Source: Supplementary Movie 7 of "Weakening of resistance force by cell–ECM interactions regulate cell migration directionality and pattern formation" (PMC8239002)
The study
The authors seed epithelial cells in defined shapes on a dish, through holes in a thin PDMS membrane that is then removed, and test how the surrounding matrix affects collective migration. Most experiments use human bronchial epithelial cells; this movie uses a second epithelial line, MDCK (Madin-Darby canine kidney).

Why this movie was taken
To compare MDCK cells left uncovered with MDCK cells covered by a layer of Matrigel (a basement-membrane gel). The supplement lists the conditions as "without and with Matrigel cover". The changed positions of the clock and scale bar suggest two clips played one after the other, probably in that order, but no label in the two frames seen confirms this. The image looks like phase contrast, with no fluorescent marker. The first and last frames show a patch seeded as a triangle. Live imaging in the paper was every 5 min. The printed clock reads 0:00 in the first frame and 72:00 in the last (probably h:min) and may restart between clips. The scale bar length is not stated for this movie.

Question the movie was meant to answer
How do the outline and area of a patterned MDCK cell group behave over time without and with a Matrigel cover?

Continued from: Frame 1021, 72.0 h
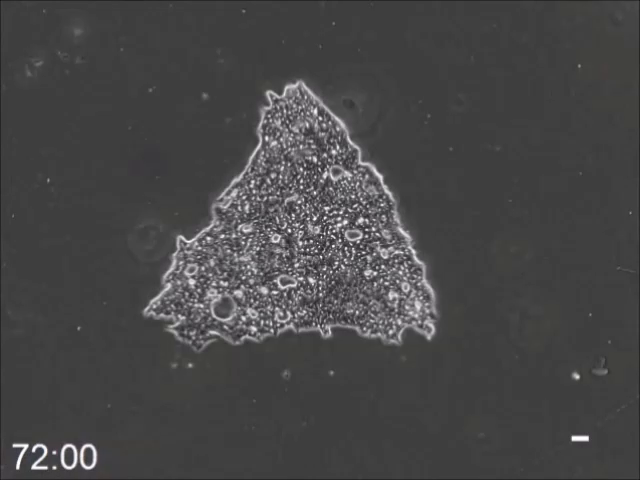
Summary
The MDCK sheets balance traction and crowding, which favour spreading, against cell-cell tension and confinement. The uncovered sheet starts as a packed triangle (0:00). Its edge cells flatten and advance within the first hour, and by 4:45 its refractile core has broken into islands between elongated cells. It adds area at a nearly constant rate, about 13% of its starting area per hour. By 14:35, when its record ends, it is a lobed, rounded polygon of mostly cobblestone cells with about 2.9 times the starting area and no sustained leader-led finger. Early spreading probably draws mainly on stored crowding; division may add cells later, and one apparent division is visible in a small cluster outside the sheet (about 12:15–12:45).

The Matrigel-covered sheet starts on nearly the same footprint but flatter and less piled up. It gains about 15% in the first 5 h, mostly on one flank, then stalls until about 25 h. It creeps outward by roughly another 15% to about 64 h and stops, ending at 1.4 times its starting area. Its slender cells turn into small, rounded, bright profiles, most clearly between 31 and 37 h, and the interior brightens until about 61 h. This probably means rounder, taller or stacked cells; division likely contributes but is not resolved inside the sheet, and a rise in density is not established. At 72:00 it is still triangular, with scalloped edges and rounded clearings, some of which came and went. Actin, adhesions and junctional forces are inferred throughout, not seen.

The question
Without cover, the MDCK group expands on all sides and loses its triangle (0:00, 4:45, 14:35). With Matrigel, it keeps a roughly triangular outline, while its edge becomes arcs between points (25:25, 72:00). At about 14:35 the areas are 2.9 times the start without cover and 1.2 times with it. Title cards name the condition before each clip.

The movie answers the descriptive question clearly for these two patches, but only partly shows that Matrigel is the cause. There is one patch per condition, the starting densities differ, and the uncovered record ends at 14:35. Lower initial crowding could explain some of the slower early expansion, but less easily the hold over the following days. The study's bronchial-cell movies show a similar contrast: an uncovered circle spreads evenly within a day, while a covered one first reorganises. That covered group later sends out long extensions, which the MDCK sheet does not do by 72:00.

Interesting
1. Rounded clearings persist under Matrigel, and some appear to open and collapse independently. They could be fluid-filled domes or early lumens, or holes held open by tension. Collagen overlays make MDCK sheets fold into lumens only when there is gel below as well (PMC4149355), so that route is not the obvious one here. Confidence is low to moderate. Confocal sections with podocalyxin and ZO-1 staining, and blocking ion transport with ouabain, would help separate these.

2. The covered interior brightens and its cells round up while area barely grows, and the margin forms arcs between points with a strong phase rim (72:00). This suggests a thickening or layered sheet with a contractile edge pinned at a few adhesions. The study's 3D imaging, probably of bronchial cells, shows stacked cells under Matrigel and a flat layer without it. Confidence is moderate for the tension, low to moderate for the thickening. Confocal height maps and nuclear counts would test the thickening; imaging actin, myosin and paxillin, cutting the edge by laser and adding blebbistatin would test the tension. An inert gel of matched stiffness would separate confinement from integrin signalling.

3. Uncovered cells elongate radially as the crowded core clears (4:45 onward), suggesting that packing and edge traction together drive early expansion. Confidence is moderate. Varying seeding density, blocking division and measuring traction and cell flow would separate their contributions.

